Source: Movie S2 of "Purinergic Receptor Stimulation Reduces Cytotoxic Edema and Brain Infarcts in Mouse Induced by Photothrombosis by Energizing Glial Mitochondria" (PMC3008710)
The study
The authors clot small cortical blood vessels in anaesthetised mice by photothrombosis (Rose Bengal dye injected into the tail vein, then irradiated with 543 nm light). They image astrocytes in the living cortex through a cranial window, and test whether the purinergic P2Y1 receptor agonist 2MeSADP and astrocyte mitochondrial function affect the injury.

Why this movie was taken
It is part of the description of how individual astrocytes behave after a clot, here in a region distal to the ischemic core. Green is GFP expressed in astrocytes of GFAP-GFP transgenic mice; it shows cell shape and is not an activity sensor. The field contains astrocytes, including an endfoot process, near a blood vessel; the vessel is not labelled in the frames. Single panel, confocal, one z-plane, 40× objective. No drug treatment is stated for this movie. The frame interval, time since the clot and scale are not given.

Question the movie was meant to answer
Do the size, shape or fluorescence of astrocytes and their processes distal to the ischemic core change over time, and if so, how?

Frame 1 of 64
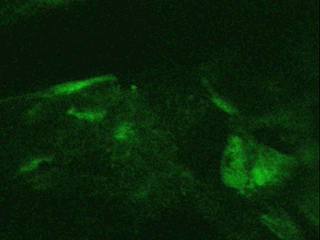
Astrocytes in living mouse cortex sit between blood vessels and neurons. Their endfeet wrap vessel walls, while their finer processes take up potassium and glutamate and move water, work that depends on ion gradients powered by ATP. When a clot cuts off oxygen and glucose, those gradients can run down; in other ischemia studies, astrocytes then take up sodium, chloride and water and swell. Away from the core, residual flow may spare them or delay this, and the movie tests which happens here.

GFP fills the cytoplasm, so it reports cell shape and local volume, not calcium or metabolism. Two broad, closely apposed GFP-rich bodies, probably astrocyte somata or one soma beside a thick process, dominate one side; the one with the brightest spot tapers to a point. A long, thin process follows the border of a large GFP-free band, which is probably the vessel lumen, making this process the likely endfoot. Shorter segments nearby are probably branches crossing the single optical plane.

The cells still hold their GFP and the processes remain slender, with no obvious beading, so their membranes appear largely intact. The broad bodies could already be swollen, but without a pre-clot image or scale this frame can serve only as the baseline.

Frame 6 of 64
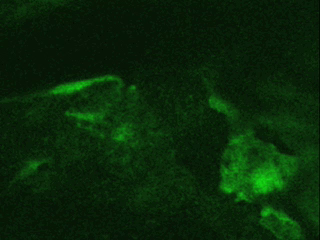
The astrocyte profile is broadening in this plane, which fits early swelling but does not yet prove it. After little change up to frame 4, the cell's profile grows by about 15%: its far side bulges outward, GFP begins to fill the cleft between the two broad bodies, the bright region widens, and the lower margin becomes ragged. The slender process above also thickens, reaching toward the body. This continuity favours one soma with a thick process or lamella over two separate cells, though overlap remains possible.

Water entry would enlarge a cell and dilute its GFP, yet the bright patch widens without dimming; a swollen part that fills more of the optical section, or a shift of the cell through the plane, could explain that. The neighbour below gains a sharp, bright rim around a dimmer interior, so more than one cell on this side changes at once. The probable endfoot and the small processes beneath it keep their width and brightness, so the change is local to the large astrocyte and its neighbour rather than a simple drift of the whole field, although a tilt of the tissue could still do this. The endfoot's tip curves away more visibly, and it shows no beading or GFP loss.

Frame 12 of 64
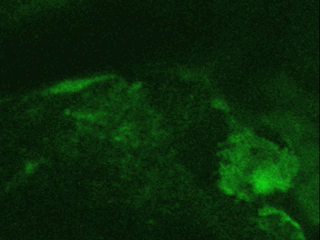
The astrocyte's profile keeps widening, by roughly another 13%, and the growth comes mostly from filling in. Its far margin rounds out, and GFP partly fills the notch along its upper edge and the cleft between the two bodies, while the ragged lobe below shrinks and fades. Fine spikes now fringe the side facing the endfoot, so much of this area is probably spongy arbor of thin lamellae, with the brightest patch as the likely soma. Lamellae taking up water would fill such gaps, but a different slice through the arbor could look the same.

The process above, which had thickened, thins and dims again, which weakens swelling as the reason for its earlier change. A faint segment gradually appears beyond it at the vessel border, suggesting that this cell also reaches the vessel. Meanwhile the original endfoot loses its curved tip and about a third of its brightness without clearly widening, its side branches fade, and the neighbour's interior darkens, leaving a thin rim. These gradual, opposing changes suggest that tissue moves through the plane as well; dilution by water could contribute to the dimming. No process beads or abruptly loses GFP, so nothing points to membrane rupture.

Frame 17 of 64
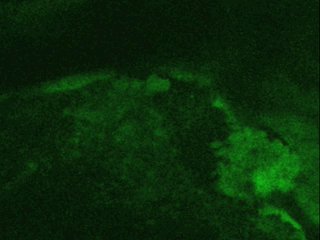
The perivascular endfoot now shows local rounding that fits swelling, while the large astrocyte keeps enlarging. A small GFP-filled knob near the endfoot's end becomes a short row of rounded lobes along the vessel border. The farthest lobe then enlarges steadily into a smooth bulb, while the endfoot's long shaft broadens slightly and loses about 40% of its brightness, as expected if incoming water dilutes its GFP. Ionic imbalance after the clot could drive such focal swelling. Endfeet are rich in the water channel aquaporin-4, but endfeet in living cortex also swell without it during spreading depression [PMC6594042]. The bulb holds its GFP, arguing against membrane rupture there.

Tissue moving through the plane remains possible: the fine side branches fade, while the other cell's process to the vessel becomes more continuous. Drift less easily explains a lobe that rounds up and grows in place. The large astrocyte's profile gains about another 17%, part of it in one step at frame 15 when its far side brightens. Its dim central patch fills and the brightest patch fades, making GFP more even, and blunt knobs project toward the endfoot.

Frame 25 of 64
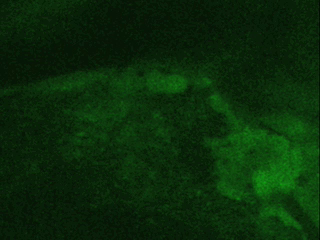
The endfoot and the large astrocyte now enlarge together in this plane. The endfoot's bulb lengthens along the vessel border from a short lobe to a smooth oval nearly twice as long, slightly brighter at its leading end, while the shaft behind it broadens and dims. The bulb advances while staying smooth and GFP-filled, so water is probably entering behind an intact membrane. The astrocyte began to widen before the bulb formed, so nothing here suggests that swelling spreads from the endfoot into it; both may be answering the same fall in flow.

The astrocyte's profile grows by about another fifth and its brightest patch dims by about a quarter. Its spiky fringe merges into a smoother edge, as if thin lamellae were filling out. The process reaching toward the vessel briefly gains a bright tip, then widens and dims, and the rim of the cell below also fades. Wider but dimmer profiles fit GFP dilution by water, probably following sodium and chloride as ion pumping fails.

The GFP-free vessel band also narrows, with tissue on both sides coming closer. Swelling tissue pressing on the vessel, vessel constriction, or the plane moving away from the vessel's middle would all do this. Defocus could also widen and dim the cells.

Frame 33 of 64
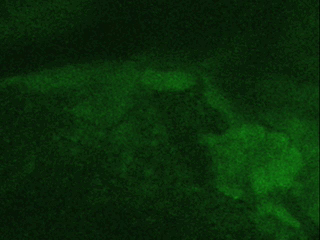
The perivascular endfoot keeps swelling in this plane, while the large astrocyte's body barely grows further. The endfoot's bulb extends at both ends into a longer, smooth oval, about a quarter longer than before, narrowing the gap to the other cell's process. Its shaft becomes a broad, diffuse band along the vessel at about half its earlier brightness. A compartment that lengthens without constrictions fits continued water entry behind a membrane that still holds GFP, probably driven by sodium and chloride loading as pumping weakens.

The whole vessel border moves toward the lumen, carrying the endfoot with it, and includes a small jump of the whole field at frame 28. The GFP-free band is now about half as wide as at the start. Swollen perivascular tissue could compress the vessel, but tissue tilting or sinking through the plane would narrow the band in the same way.

In the large astrocyte, the small dark spot in the body disappears and the brightest patch fades toward its surroundings, but the outline stays nearly the same. Its process to the vessel flickers in brightness, then ends as a wider, fainter, more continuous strand. Fine neuropil branches blur as well, so defocus probably contributes to this evening-out.

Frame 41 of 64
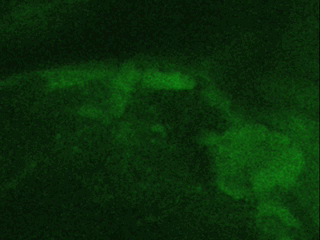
The perivascular endfoot has stopped elongating, and its anatomy becomes clearer: a thick stalk runs from the vessel border into the tissue, with a short branch at its inner end. The stalk emerges gradually from a diffuse haze, first as a faint edge and later as a well-bounded trunk. It probably links the endfoot to a soma outside this plane, so water and ions could be shared along it. The bulb stays the same length but brightens by about half, and the shaft brightens with firmer margins while remaining much wider than at the start. A swollen process would fill more of the optical section and brighten despite dilution, and loss of water would concentrate its GFP. However, bulb, shaft and stalk sharpen together while the other cell's process to the vessel stays faint, so a focal shift probably contributes.

The large astrocyte has reached a plateau: its profile hardly changes, at about twice its area in frame 1, and its GFP is more even. The neighbour's rim becomes broader and less distinct from its interior. The vessel band stays near its narrowest. The enlarged state therefore persists through this interval, and no compartment abruptly loses GFP.

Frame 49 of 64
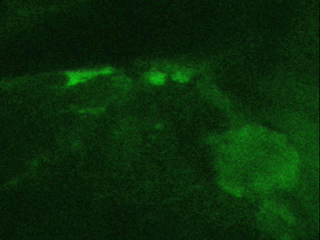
The perivascular endfoot's broad profile now breaks into smaller, brighter compartments, so continued swelling no longer explains it. The bulb's far end first becomes ragged and fades. A waist then forms late in the interval, leaving two rounded lobes with much less GFP between them. Meanwhile the shaft narrows into a wedge about three times brighter, as water loss concentrating its GFP would predict, although ischemic beading could also pinch a process into lobes.

The GFP-free vessel band begins to widen again at the same time, mainly as the opposite wall draws back. This would follow if perivascular swelling were easing, or if the plane were moving back through the vessel. The stalk also fades and its side branch thins, which favours some movement through the plane. The dark gap therefore cannot show that the process has been severed, and the larger lobe keeps its GFP.

The large astrocyte keeps nearly the same size and becomes more even in GFP, so the endfoot starts to change back before this cell does. A shift of the whole field should have altered both together, but a tilt could spare one side.

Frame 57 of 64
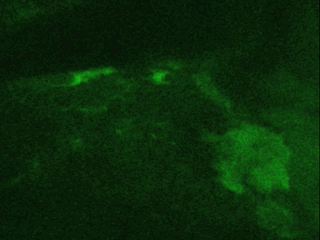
Both the endfoot and the large astrocyte now shrink in this plane. The endfoot's far lobe loses its GFP almost at once at the start of the interval, leaving only a faint strand above. The remaining lobe gradually changes from round to angular, with a concave face toward the gap, and dims, while the shaft thins. The rest of the field shows no comparable jump when the lobe disappears, so this is a local event: a pinched-off lobe may have shed water or leaked GFP, or a thin remnant may have slipped out of the plane.

The large astrocyte, which had held its size until now, loses about 10–25% of its profile, depending on where its edge is drawn. Its far margin draws inward, a GFP-free cleft opens along its lower edge, and its GFP becomes patchier. The cleft recalls the one that filled early on, so swelling may be partly reversing or the earlier level returning. The vessel band goes on widening. The neighbour below differs: its rim fades into a hazy, filled disc, which suggests that this cell is being cut at another level. The astrocyte's process to the vessel sharpens instead of fading, arguing against general GFP loss.

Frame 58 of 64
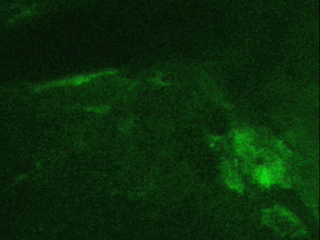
Several cells change together within one frame, which a refocus, a tissue shift or a gap in recording explains better than any single cellular event. The endfoot's wedge becomes a long, slender process along the vessel border, its remaining lobe shrinks to a faint branched remnant, and the large astrocyte's process to the vessel dims. At the same moment that astrocyte's body regains a bright patch, probably the soma, beside darker gaps in its arbor, and the neighbour below shows a crisp rim around a dim interior. This is by far the largest single-step change so far.

Water leaving the cells could thin processes and concentrate GFP, but it would hardly reshape separate cells at once. If frames are missing here, however, shrinkage that was already under way could have finished unseen.

The cells do not simply return to the starting level. The astrocyte's outline still resembles the previous frame more than frame 1, and the vessel border lies about ten endfoot-edge positions nearer the lumen than at the start, roughly the width of the endfoot itself. The slender endfoot and gapped arbor therefore fit either recovery from swelling or a new level through intact cells. The preserved shapes and GFP suggest that these distal astrocytes remain largely intact.

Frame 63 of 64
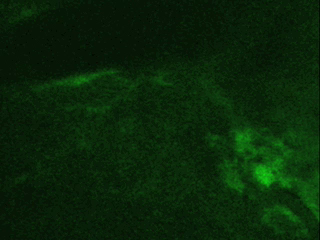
The large astrocyte loses GFP mainly from its spongy arbor, and less from its soma, so swelling does not explain this interval. The lamellae and the lobe on the endfoot's side fade gradually by about a fifth to a quarter and dark gaps open between them. The compact bright patch keeps about the same size but also dims, by roughly an eighth. That relative persistence supports my reading of the patch as the soma. A small, even darkening at frame 60 also reaches the empty vessel lumen, so it comes from the recording and not from the cells.

Lamellae could be thinning as they release water, and bleaching or slow leakage could add a general loss, because the soma and endfoot dim a little as well. Meanwhile, a broad GFP-filled profile beyond the cell brightens and becomes better defined, the lower rim of the neighbour below fades, and fine strands appear beneath the endfoot. These mixed changes best fit slow tissue drift through the plane, after the abrupt step at frame 58.

The endfoot stays slender along the vessel border, slightly dimmer and softer, with no bulb re-forming. Soma and endfoot keep most of their GFP, but one drifting plane cannot separate recovery from a change of level.

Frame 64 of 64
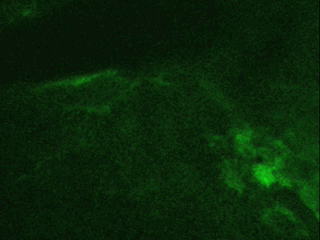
The distal astrocytes do not clearly change over this last step, so the movie ends with cells that still hold their GFP and much of their fine structure. The soma remains compact and bright, while the lobe on the endfoot's side and the neighbour's rim dim a little. The endfoot stays slender along the vessel border, and its tip and the fine strands beneath it look crisper. Its softening at frame 63 was therefore probably a small focus fluctuation rather than a change in the endfoot.

Swelling should round and thicken these thin processes, and membrane rupture should drain GFP from soma and endfoot; neither is visible. Residual flow probably sustains enough ATP for ion pumping here, but GFP measures neither. The large astrocyte's profile, which had about doubled by mid-movie, has lost most of that gain, and the endfoot is again about as thin as at the start. Lasting swelling is therefore not evident in these distal astrocytes. A reversible swelling fits the course of the movie, although one shifting plane cannot show how much of it was a true volume change.

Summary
Astrocytes link neurons to blood vessels: endfeet line vessel walls, while fine processes clear potassium and glutamate using ATP-dependent ion gradients. When flow falls, ions and water can enter and swell them.

At frame 1 the endfoot is slender and the large astrocyte is split by a cleft. The astrocyte starts to widen at about frames 4–6, before a rounded lobe appears along the vessel beyond the endfoot (frames 13–17). By about frame 30 the astrocyte's profile has roughly doubled in area, its clefts have filled and its GFP is more even; it stays so until about frame 49. The lobe becomes an elongated bulb by frame 33 and the endfoot thickens, while the GFP-free vessel band narrows to about half its width (frames 33–41). The endfoot's profile then breaks up and narrows (about frames 43–57), the vessel band widens again, and the astrocyte shrinks and its cleft reopens (frames 50–57). At frame 58 several cells change together in one step, best explained by refocus, tissue shift or a recording gap. By frame 64 the endfoot is thin again and a compact bright patch, probably the soma, has returned within a patchy arbor. No abrupt cell-wide GFP loss is evident.

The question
Largely answered as a description. Size, shape and fluorescence all change: endfoot and astrocyte profiles enlarge and the astrocyte's brightest patch dims to about half (frames 1–41), then the profiles shrink and become patchier (43–64). The gradual rise, plateau and fall fit reversible swelling, and much of the reversal precedes the frame 58 step. The paper's other movie, from the edge of the ischemic core, gives a useful contrast: there the cells round into smooth bulbs and then lose nearly all their GFP, whereas here rounded profiles give way to slender ones and soma and endfoot keep GFP.

However, the narrowing vessel band, the appearing and vanishing structures and the step at frame 58 show that the tissue or plane also shifts, so cell volume itself is not established. Without a pre-clot baseline or time scale, neither the onset nor the rate of these changes, nor the clot as their cause, can be established.

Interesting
1. The astrocyte's profile enlarges first, the endfoot's bulb follows, and the endfoot starts to change back before the astrocyte does (frames 4–17 and 43–57). Endfoot and cell body may regulate volume separately. Aquaporin-4 could speed water entry, but endfoot swelling in living cortex during spreading depression occurs without it and recovers within minutes [PMC6594042]; in slices deprived of oxygen and glucose, astrocyte processes swell more than the soma [PMC4245134]. Confidence is low to moderate; z-stacks with a labelled vessel, in normal and aquaporin-4-deficient mice, would test it.

2. The vessel band narrows and widens again as the cells enlarge and shrink (frames 1, 41, 64). Swollen perivascular tissue could compress the vessel, or the vessel could constrict, but a plane moving off the vessel's middle and back would look the same. Confidence is low; an intravascular dye with z-stacks and line scans would separate these and measure flow.

3. The neighbouring cell forms a rim around a GFP-poor interior, fills to a hazy disc, then shows a crisp rim again (frames 12, 55, 58). It may enwrap a capillary or neuron, so its shape could reflect changes in that structure or the level of the slice. Confidence is low; an intravascular dye and a neuronal label would identify it.

